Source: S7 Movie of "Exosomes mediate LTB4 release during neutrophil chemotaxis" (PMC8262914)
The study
LTB4 is a lipid attractant that neutrophils make after sensing a primary attractant such as fMLP. The authors ask how it leaves the cells and whether extracellular vesicles play a part, using human blood neutrophils and the neutrophil-like line PLB-985.

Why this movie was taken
It tests exosomes purified from differentiated PLB-985 cells expressing mCherry-tagged 5-lipoxygenase (5-LO, an LTB4-synthesizing enzyme). The donor cells had been treated with DMSO (vehicle, left panel) or MK886 (right panel), which inhibits the 5-LO activating protein and so LTB4 synthesis. The filmed cells are neutrophils in an EZ-Taxiscan chemotaxis chamber; labels mark neutrophils at the top and exosomes (100 µg/ml) at the bottom of each panel. Images are greyscale, with no fluorescent marker shown. The caption gives one image every 15 s for 50 min; the file has about 215 frames, slightly more than that implies. No clock or scale bar is visible in the supplied frames.

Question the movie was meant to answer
How do neutrophils behave when facing exosomes from DMSO-treated or MK886-treated cells, and do the two panels differ?

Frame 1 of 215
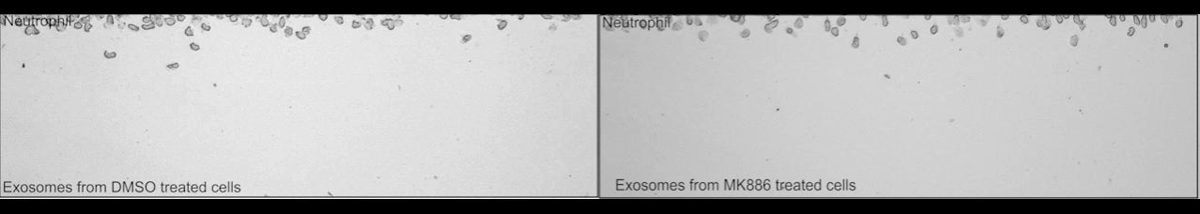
Human neutrophils wait at one edge of a shallow channel, with exosomes loaded at the far side as the possible attractant. Neutrophils detect LTB4 mainly through BLT1, a Gi-coupled receptor. From other work, its signalling drives Rac- and Arp2/3-dependent actin growth at the front while RhoA and myosin contract the rear, so a shallow gradient becomes directed crawling. LTB4 is made from arachidonic acid by 5-LO, which needs its activating protein (FLAP), followed by LTA4 hydrolase. MK886 blocks FLAP in the donor cells, so their exosomes should carry or generate less LTB4. The comparison therefore asks whether the vesicles' pull depends on donor LTB4 synthesis rather than on other cargo. Exosomes are too small to resolve here, and any gradient must be inferred from how the cells move.

At this point nearly all neutrophils in both panels still line the starting edge, and the channel ahead is empty of cells. A few on the DMSO side lie slightly farther out, and one is elongated with a narrowed end, which suggests it is already polarized. One frame cannot show whether these cells are responding or were simply loaded there, so the two populations start out broadly alike.

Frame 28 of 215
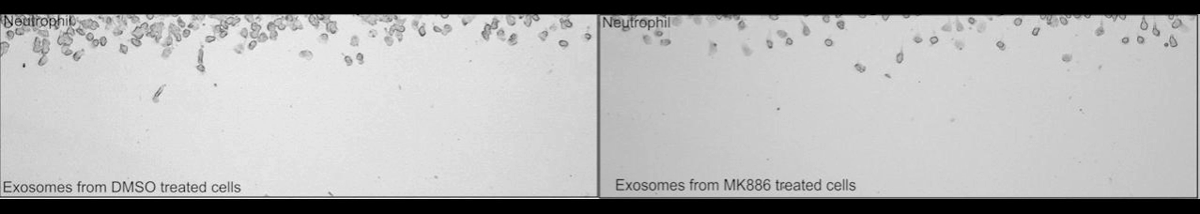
Neutrophils facing exosomes from DMSO-treated donors are leaving the reservoir in growing numbers, while those facing MK886 exosomes mostly hold near the start. Over roughly 7 minutes (nominal timing), the DMSO-side edge thickens into a crowded, several-cell-deep band, and two forward cells stretch along the gradient axis late in the interval. The early outliers show that activation is not yet steady chemotaxis: one repeatedly reshapes with no net advance, while the leader gains ground mainly after a slow start. That delay probably reflects the time needed for attractant to spread and for cells to stabilize one actin-rich front.

MK886-side neutrophils are not inert. A few creep forward, and several become teardrop-shaped with thin tails trailing toward the start, suggesting polarization with poor rear detachment. The early difference fits reduced LTB4 signalling, but unequal cell loading could also contribute, and most DMSO cells have not yet migrated far.

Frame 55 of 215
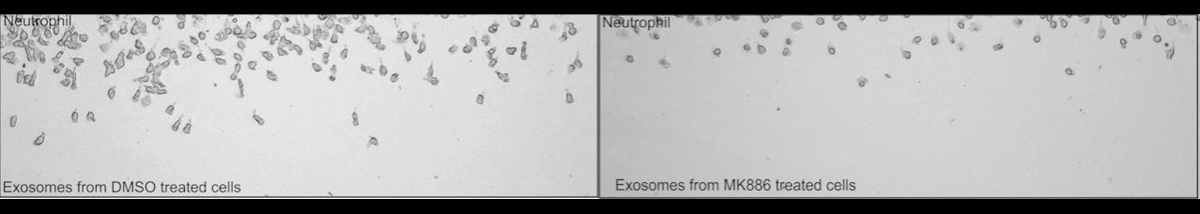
Neutrophils facing DMSO-donor exosomes have moved from scattered activation to collective chemotaxis. The crowded band loosens and advances, and polarized cells crawl out ahead of it, the farthest about two-thirds of the way across. One pair gains ground steadily over these roughly 7 minutes, wide front ahead and thin tail behind, as expected if Rac-driven protrusion and myosin-driven retraction are stably aligned. Guidance is still imperfect: the earlier leader turns sideways, then doubles back toward the crowd. Several cells also gather in a clump, then elongate in different directions. Neutrophils can make and relay LTB4 themselves, so local relay could explain the clump, but so could chance contact.

MK886-side neutrophils advance little as a population. The farthest creeps about a cell length and then stalls, two or three others gain one to one and a half, and some tailed cells round up, suggesting their polarity is not sustained. The widening gap supports a need for donor LTB4 synthesis. The two visible populations began about equal, so the fuller DMSO side is itself part of the response, unless more cells were waiting unseen in its reservoir.

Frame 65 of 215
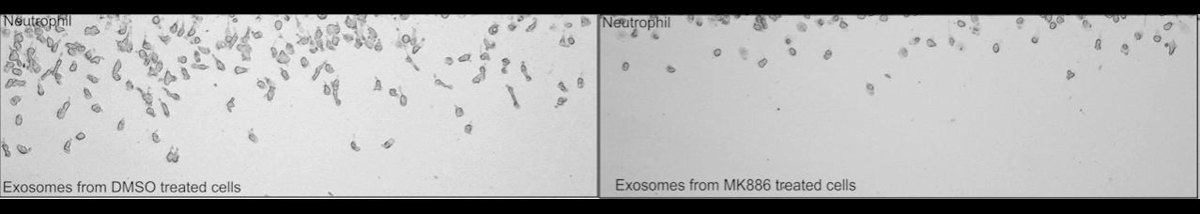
Neutrophils facing DMSO-donor exosomes keep up directed migration while followers fill the space behind the front. Over about 2.5 minutes (nominal), the paired cells advance at a fairly steady pace, now touching, to roughly three-quarters of the way across. Persistence varies among leaders: one turns sideways before resuming, and another stalls, then drifts slightly back. Fronts are probably being lost and rebuilt while the population still reads the gradient.

Contacts are brief. The earlier clump spreads into forward-moving cells, and neighbours repeatedly meet and separate, so it was not a stable aggregation centre. Some followers trail in contact behind stretched cells. LTB4 relay could produce such head-to-tail files, but crowded cells sharing one gradient could too.

MK886-side neutrophils still reshape, and several creep forward by about a cell length or less. They can therefore move, but seem weakly guided or weakly stimulated, perhaps by residual LTB4 or other cargo; undirected motility is also possible.

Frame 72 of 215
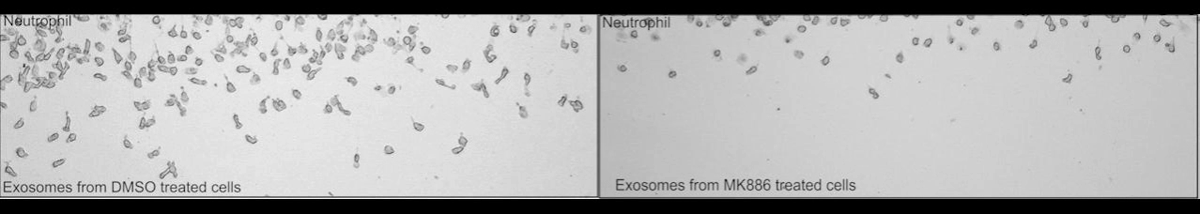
Neutrophils facing DMSO-donor exosomes keep climbing the gradient, and tail release now looks like one limit on their speed. Over under 2 minutes (nominal), one cell stretches behind its advancing front, then loses its long tail and becomes compact farther forward. This fits RhoA-myosin contraction overcoming rear adhesion, although neither is imaged. Other cells crawl forward with fine tethers still trailing toward the start, so their bodies can move before the rear fully lets go.

The leading pair gains about a cell length, but its outline splays into several projections, suggesting competing fronts. Another leader barely advances, while a follower catches the cell ahead and the two touch. A crowded group farther back fans out into separate cells. Such brief contacts are compatible with LTB4 relay but do not demonstrate it.

MK886-side neutrophils mostly hold position. The farthest cell elongates and inches forward without reaching mid-channel, so their motor machinery works but sustained guidance still seems weak.

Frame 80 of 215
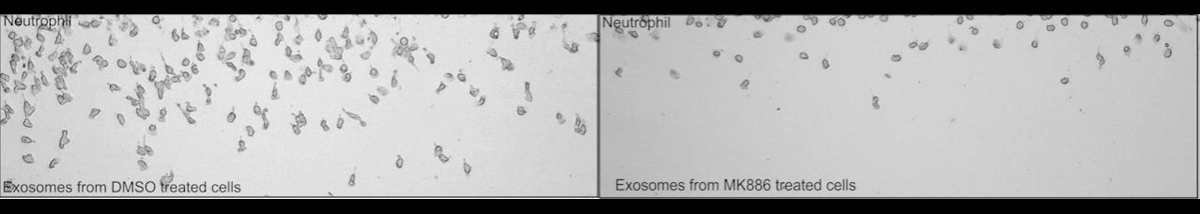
Neutrophils facing DMSO-donor exosomes keep chemotaxing through repeated collisions, with several leaders now close to the exosome side. Over about 2 minutes (nominal), the splayed leading pair draws in to a more compact outline and gains a little ground, so its competing projections did not stop it. Behind them, one cell holds a broad front and narrow rear and advances steadily, as expected when front protrusion and rear contraction stay coupled.

Crowded followers are less orderly. Several cells converge, overlap, then partly separate, one leaving a thin stalk between its body and a flattened foot. Elsewhere a tight, star-shaped cluster forms near the start and is still there. Local LTB4 release could hold it together, but adhesion between activated or damaged cells is equally possible.

MK886-side neutrophils mostly stay put. Two creep forward, the farthest now nearing mid-channel, so their response is weak and slow rather than absent.

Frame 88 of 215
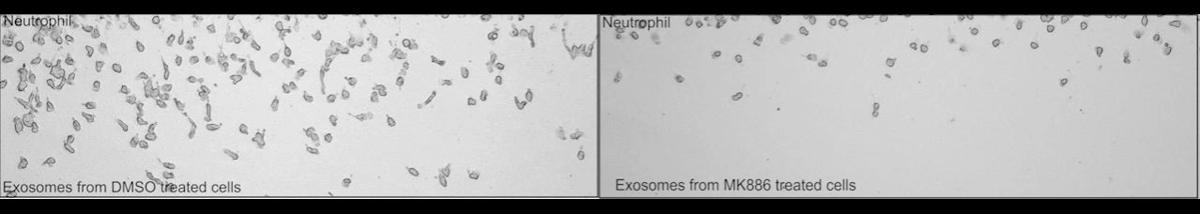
Neutrophils facing DMSO-donor exosomes are slowing near the head of the migration and catching up behind, although the foremost cell now touches the exosome edge. Over about 2 minutes (nominal), most other advanced cells gain about half a cell length or less, and one flattens sideways before moving on. The formerly trailing pair advances about a cell length to draw level with them. Slowed leaders may be meeting a shallower gradient or saturating their LTB4 receptors near the source, though local adhesion could also hold them up.

Followers increasingly move in contact. One cell draws out into a thin rod, its front creeping forward, and others line up behind it in a file. Two neighbours join and advance together, each with its own tail, while a leading cell separates from its cluster. LTB4 relay or simple crowding could explain this. The star-shaped cluster near the start thins, leaving a nearly stationary round cell, so it was not a lasting recruitment centre.

MK886-side neutrophils again mostly hold position. One advances about a cell length, and another edges back, consistent with weak guidance.

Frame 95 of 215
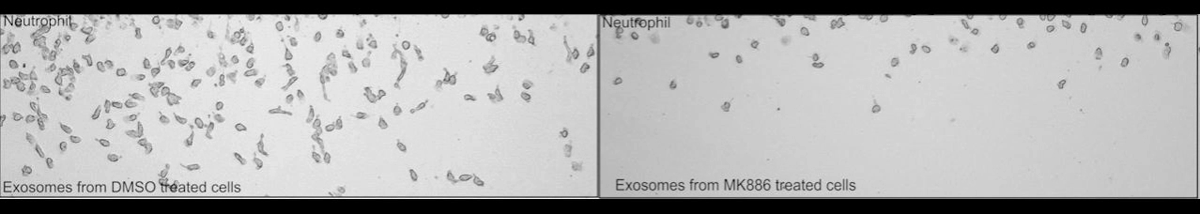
Neutrophils facing DMSO-donor exosomes still stream forward as mobile individuals, and the first completes the crossing while other leaders linger near the source. Over under 2 minutes (nominal), the foremost cell passes out of view at the exosome edge, and a second slides down toward it. Other lead cells make little further headway, and three draw into a sideways row. A follower behind them gains about two cell lengths, so motility is not failing generally. Receptor saturation or a flattened gradient near the source could explain the lingering, as could geometry at the channel's far edge.

Clumps farther back keep loosening. One multicellular knot breaks into separate cells, and neighbours touch, overlap and part, often with short tails pointing back toward the start. Another group strings out into a longer head-to-tail file along the gradient. Such turnover argues against permanent aggregation; LTB4 relay remains possible but unproven.

MK886-side neutrophils remain weakly guided. The farthest stays near mid-channel, rounding up without advancing, while another creeps about a cell length, partly sideways, trailing a thin tail.

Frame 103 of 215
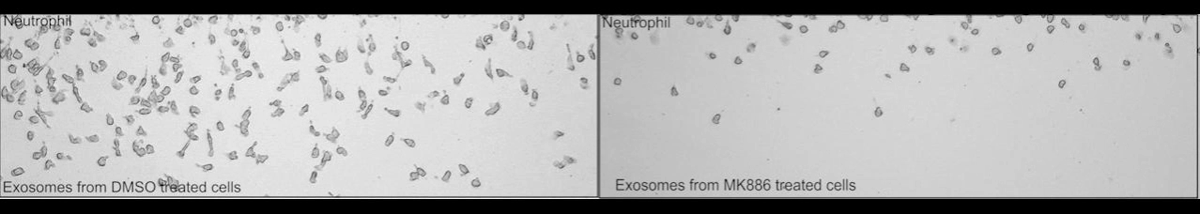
Neutrophils facing DMSO-donor exosomes keep moving individually, while local encounters sometimes redirect them. Over about 2 minutes (nominal), two converging cells overlap as one compact mass, then pull apart, so this contact was transient. Nearby, a neutrophil draws out into a rod with its front edging forward, as a cell ahead backs up by roughly a cell length, partly sideways, to meet it; a third trails behind, making a file. This file therefore formed by mutual approach, not simply by followers tracking a leader. A local LTB4 cue could override the exosome gradient, but a random turn in a crowd is also possible.

Leaders behave unequally near the exosome side. A second cell slips over the far edge and almost disappears, while the sideways row loosens with little net advance and one follower reaches a leader and stops beside it.

On the MK886 side, the tailed crawler loses its tail, gains about a cell length and takes the lead just past mid-channel. The former leader, rounded but still tailed, barely moves, as do most others.

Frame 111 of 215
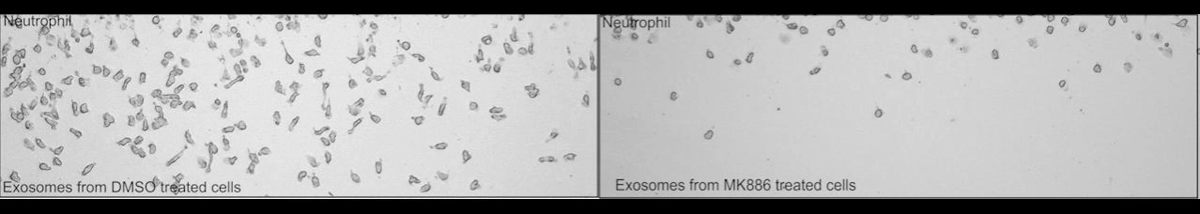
Neutrophils facing DMSO-donor exosomes still chemotax, but their paths diverge near the source. Over about 2 minutes (nominal), of two followers that start abreast, one advances over two cell lengths while the other turns sideways. Among the lingering leaders, one retreats about a cell length. Motility without consistent direction favours a flattened or competing gradient over simple arrest, although local LTB4 is not measured.

Farther back, contacts keep turning over. One clump breaks into separate cells, while a nearby group merges into a broad, flattened mass with a tethered cell behind it. One cell leaves its neighbours to join the stretched rod. Another crawls diagonally, its front advancing over a cell length while its knobbed tail barely slides, so rear release lags protrusion.

On the MK886 side, the farthest cell creeps steadily by about a cell length, to nearly two-thirds across. The next farthest stays put, but a few cells farther back also edge forward by up to a cell length. The response is therefore slow and patchy, perhaps driven by residual LTB4 or other cargo.

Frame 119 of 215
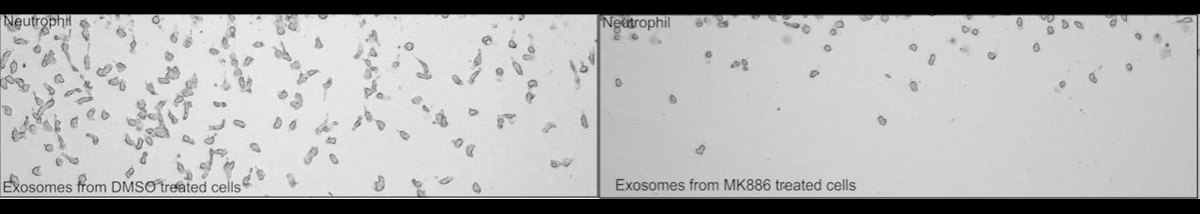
Neutrophils facing DMSO-donor exosomes still chemotax, though contacts hold some back. Over about 2 minutes (nominal), one clump elongates and resolves into two cells, while a touching pair advances, its leader gaining about two cell lengths before they separate. Nearby, a long stalk stays stretched into a broad, flattened mass that barely advances, suggesting rear adhesion outlasting contraction or overlapping cells that cannot slide apart. The long diagonal rod ends differently: it gives way to a shorter cell with a small speck nearby, perhaps a membrane remnant left as the tether broke. Close to the source, one tailed cell crosses the exosome edge and leaves view, while others linger just short of it.

MK886-side neutrophils are responding late and slowly. The farthest advances about a cell length, to nearly three-quarters across; the next farthest, long stationary, begins creeping, and a few others move up to a cell length the same way. This favours a weak residual attractant, through leftover LTB4 or other cargo, although many cells remain still and unguided spreading could look similar.

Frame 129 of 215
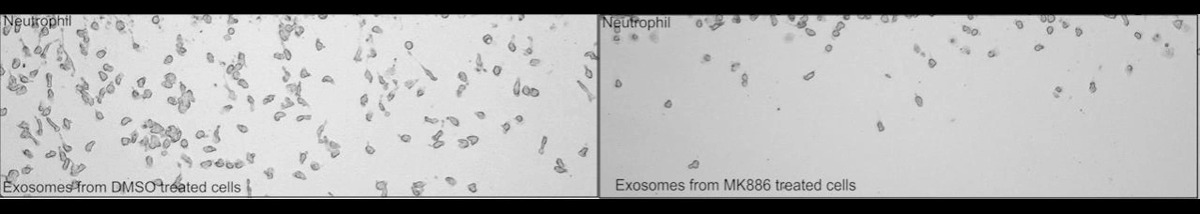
Neutrophils facing DMSO-donor exosomes now show a local gathering superimposed on weakening forward migration. Over about 2.5 minutes (nominal), cells around the stalked, flattened mass first form an open ring beside it, then close into one overlapping knot in which the stalk is no longer distinct. By the end the knot is loosening into smaller lumps. A second knot grows nearby as several neighbours merge. Neutrophil swarming around damaged cells depends on LTB4 relay in other settings, so a stalled or injured cell could be the local source here. However, some close neighbours never join, so crowding behind an obstruction remains plausible. Nearer the exosomes, several followers line up sideways, and the leaders gain almost nothing, again suggesting a weak gradient there.

MK886-side neutrophils keep creeping. The farthest gains just over a cell length, to about four-fifths across, and another advances similarly, while most barely move. Their late response therefore continues but recruits few cells.

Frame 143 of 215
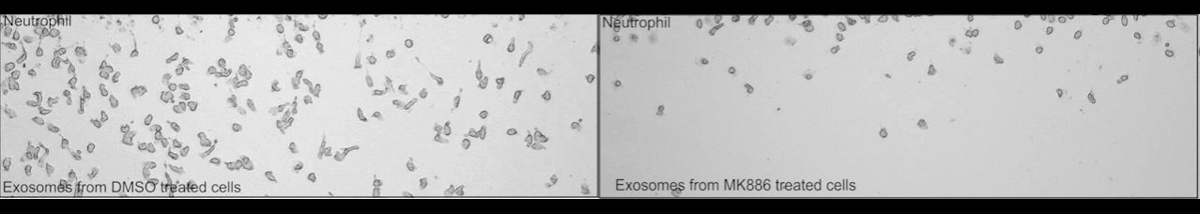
Neutrophils facing DMSO-donor exosomes keep gathering, but no gathering becomes a lasting swarm. Over about 3.5 minutes (nominal), the large knot opens into separate cells. Its neighbour tightens into a star-shaped cluster before loosening too, while smaller clusters form elsewhere. If LTB4 relay drives this, its sources are probably brief and local, though collisions among crowded cells could look the same. Near the start, several tethered cells stretch, round up and stretch again while their tails stay anchored, so weak rear release, not lost protrusion, probably holds them back. Crossing continues meanwhile: two cells that had lingered at the exosome edge pass out of view, and another advances two to three cell lengths to reach it.

On the MK886 side, the farthest cell keeps its steady pace, roughly half a cell length per minute, and also reaches that edge, while another gains over one and a half cell lengths. The next farthest creeps, then stalls, and most barely move. These crawlers are slower than the early DMSO-side leaders were. Reduced donor LTB4 synthesis therefore seems to limit both how many neutrophils respond and how fast, without preventing a responder from crossing.

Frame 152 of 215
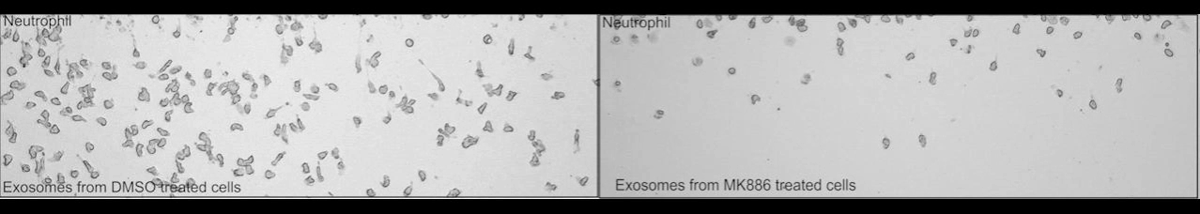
Neutrophils facing DMSO-donor exosomes now spend much of their motility on turning and rearranging contacts. Over about 2 minutes (nominal), a loose ring of cells merges into a chain, then partly separates again. Elsewhere a star-shaped cluster strings out into neighbouring cells, while another persists. Several single cells bend into crescents; one spreads sideways before curving, with almost no net advance. Its front probably keeps protruding without a stable axis, as expected if the gradient is weak or local LTB4 sources compete, although crowding could also deflect it. A long-tailed cell farther back still barely moves, reinforcing the idea that rear release holds some cells back.

On the MK886 side, the neutrophil at the exosome edge leaves view. Of the next two, the trailing cell gains about one and a half cell lengths and draws level with its neighbour, which gains less. A few others creep forward up to a cell length while many hold still, so a weak directional response persists without spreading to most cells.

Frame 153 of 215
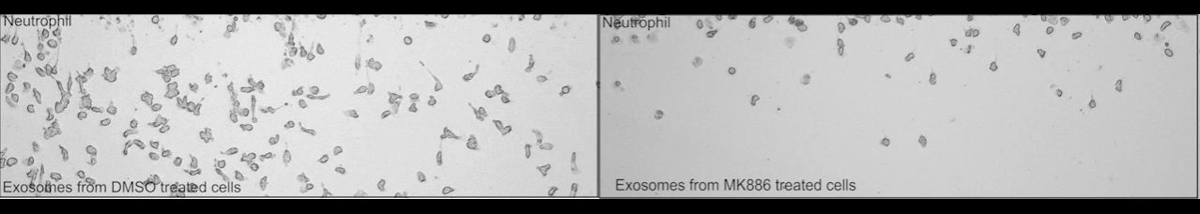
Neutrophils facing DMSO-donor exosomes are still polarized and mixing, but this step cannot be read as 15 seconds of migration. Clusters and single cells across the panel are replaced by quite different arrangements, whereas crawling neutrophils here usually cover less than a fifth of a cell length in that time. The rearrangement is about as large as that normally seen over roughly two minutes. MK886-side cells keep almost the same positions and shapes, so a sudden burst of motility on the DMSO side is less likely than missing images there. The field is the same, since fixed specks have not shifted, and a long-tailed cell and stretched tethers near the start persist. That also suggests their rears remain anchored.

I therefore cannot link individual cells or contacts across the gap. The population's state has not obviously changed: tailed cells, lobed clumps and loose chains coexist, with no large swarm. From here the two panels may be out of step, so comparing their timing is less secure.

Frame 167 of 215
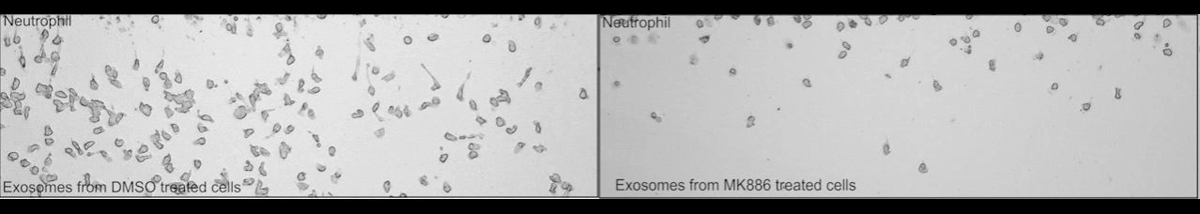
Neutrophils facing DMSO-donor exosomes have settled into constant partner exchange rather than net advance. Over about 3.5 minutes (nominal), a compact clump strings into a column and breaks into single cells and pairs, while stretched cells join a flattened mass behind it and partly separate again. Another broad, tethered mass persists but reshapes, and new neighbours link up at the side. Brief LTB4 relay could drive this turnover, but so could crowding, since no gathering keeps growing. Some tailed cells near the start creep forward as their tails lengthen, whereas one long-tailed cell stays anchored with no gain, so rear release again lags protrusion. Motion is gradual here, supporting missing images at the earlier jump.

MK886-side neutrophils still include a few directed crawlers. Of the two level leaders, one gains about two and a half cell lengths while the other rounds, then creeps less than one with a thin tail. A cell farther back gains about two; most hold still. Weak residual attractant thus still seems enough for a minority.

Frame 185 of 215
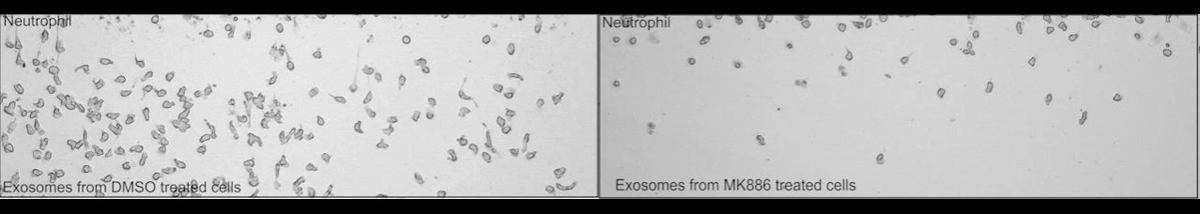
Neutrophils facing DMSO-donor exosomes keep joining and leaving small groups, while the crowd shifts toward the source by only about 1% of the channel over about 4.5 minutes (nominal). One cluster spreads into a broad overlapping mass, then loosens into single cells. Another mass builds nearby late on and soon strings out into a chain. A knot at the exosome edge also separates, while a file of stretched cells forms farther back and partly loosens. Such short-lived contacts fit brief LTB4 relay or crowding, but not a growing swarm. Near the start, some cells remain tethered, so rear release probably still limits them.

MK886-side neutrophils respond slowly: more than half of the cells already out in the channel creep toward the exosomes. The leader reaches that edge and leaves view; a few others gain one to two cell lengths, while the next farthest gains about one, then stalls. Shared direction alone is weak evidence, because cells spreading from one edge without a cue would also move outward. In the study's separate buffer recording, cells creep out too, but none passes mid-channel by this time. That contrast favours a weak residual cue, from leftover LTB4 or other cargo. Many cells along the starting edge still hold back, and those that move are slow.

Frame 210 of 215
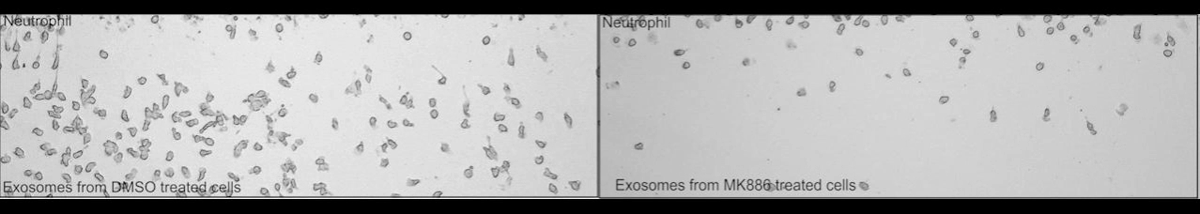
Neutrophils facing DMSO-donor exosomes still edge toward the source as a crowd, but far more slowly than in the first wave. Over about 6 minutes (nominal), the rear of the left-hand crowd draws forward by roughly half a cell length and the space behind it thins, so directional bias persists beneath the mixing. A flattened gradient or competing local cues could explain the slow pace. Within that crowd, cells meet, stretch into a chain, then loosen into separate cells. One compact cluster instead keeps its place, ending star-shaped but not clearly larger. Local LTB4 could retain its members, as could adhesion. Near the start, tethered cells still gain little.

Neutrophils facing MK886 exosomes continue their late, slow crawl. Two leaders gain about two and a half and four cell lengths to reach the exosome edge. Several behind them gain one to three, while one turns sideways before resuming with a thin tail. Cells along the starting edge mostly stay. This fits a weak residual cue that can guide cells already in the channel but recruits few more; the two visible starting populations were similar, though unseen reservoir numbers could differ.

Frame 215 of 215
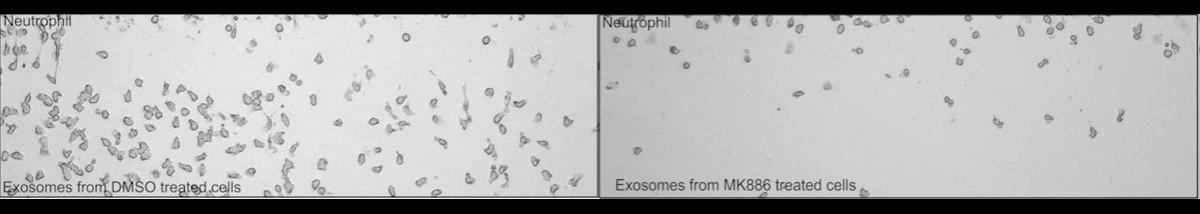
Neutrophils facing DMSO-donor exosomes end the movie active, with a slow forward drift too small to judge cell by cell in just over a minute (nominal). One lobed clump splits into two elongated cells, while a touching pair meets a neighbour and merges into a new irregular clump beside thin, stretched remnants. The star-shaped cluster that had held its place now loosens to a few cells, so even the most persistent gathering did not become a swarm. LTB4 relay therefore remains a possible but untested cause of these contacts.

MK886-side neutrophils keep creeping, most channel cells gaining about half a cell length or less while one slides sideways; the two leaders reach the exosome edge, one partly out of view, and the starting edge stays populated.

Overall, exosomes from vehicle-treated donors drew more neutrophils, sooner and faster, supporting a role for donor LTB4 synthesis. The visible populations started about equal, so starting numbers alone are an unlikely explanation, although the hidden reservoirs cannot be compared. The weak MK886 response could reflect residual LTB4, other cargo or partly unguided motility.

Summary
Neutrophils can sense LTB4 through BLT1 and, from other work, convert a gradient into front actin growth and rear myosin contraction. Times are nominal. Both populations begin at the starting edge with about equal visible cell cover. By about 7 min, neutrophils facing DMSO-donor exosomes crowd into the channel; by 13–20 min many are polarized and migrating, with leaders near the exosomes. From about 20 min leaders slow on average, yet the first touches the exosome edge by about 22 min and others cross later, while followers turn, touch and regroup.

Across 27–53 min the crowd keeps drifting slowly toward the exosomes and much of the start-side region clears, apart from tethered cells. A jump near 38 min, probably about two minutes or more of missing DMSO-side images, makes the later rate uncertain.

Neutrophils facing MK886-donor exosomes mostly stay near the start. A few creep out; the first reaches the far edge at about 35 min, a second at about 44 min and two more in the last minutes, but the starting edge remains populated.

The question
The panels differ strongly: DMSO-donor exosomes draw many neutrophils quickly, whereas MK886-donor exosomes draw few, slowly. Frames 28–80 show this best. Equal visible numbers at the start argue against cell loading alone, though the hidden reservoirs remain uncertain.

The movie clearly shows a difference in behaviour, but only partly establishes its cause. It shows neither LTB4 nor exosomes. MK886 carried over with the vesicles, or altered vesicle cargo, could contribute. The study's separate recordings help: towards buffer (S5), neutrophils creep out but none passes mid-channel in the same time, so the MK886 response is probably slightly more than unguided spreading. With an LTB4 receptor antagonist (S6), neutrophils facing exosomes stay mostly near the start, while untreated ones cross. This agrees with earlier work on exosome-driven chemotaxis (PMC4711796). These are different runs, and one run of each cannot show reproducibility.

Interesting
1. Some DMSO-side neutrophils stay tethered by long tails while their fronts keep protruding (frames 143–215). Rear release may limit their speed; blocking ROCK or myosin II is known to leave neutrophils elongated by failed uropod retraction (PMC9630475). The tethering is clear; the mechanism here is a guess. Image myosin and integrins, and vary surface adhesion.

2. DMSO-side neutrophils form rings, files and star-shaped clusters that loosen (frames 80–215). Brief LTB4 relay is possible, but crowding or adhesion could suffice. The turnover is well supported, its cause is not. Compare responder-side MK886 and density-matched cells, with a viability dye.

3. A few MK886-side neutrophils cross completely, the first at a steady pace (frames 95–147). Most others in that channel creep far more slowly than the early DMSO-side leaders, so both recruitment and speed seem reduced. I am moderately confident of this, less so that residual LTB4 guides these cells. Repeat with buffer and washed-vesicle controls in the same run, measure vesicle LTB4, and block BLT1 on the MK886 side.

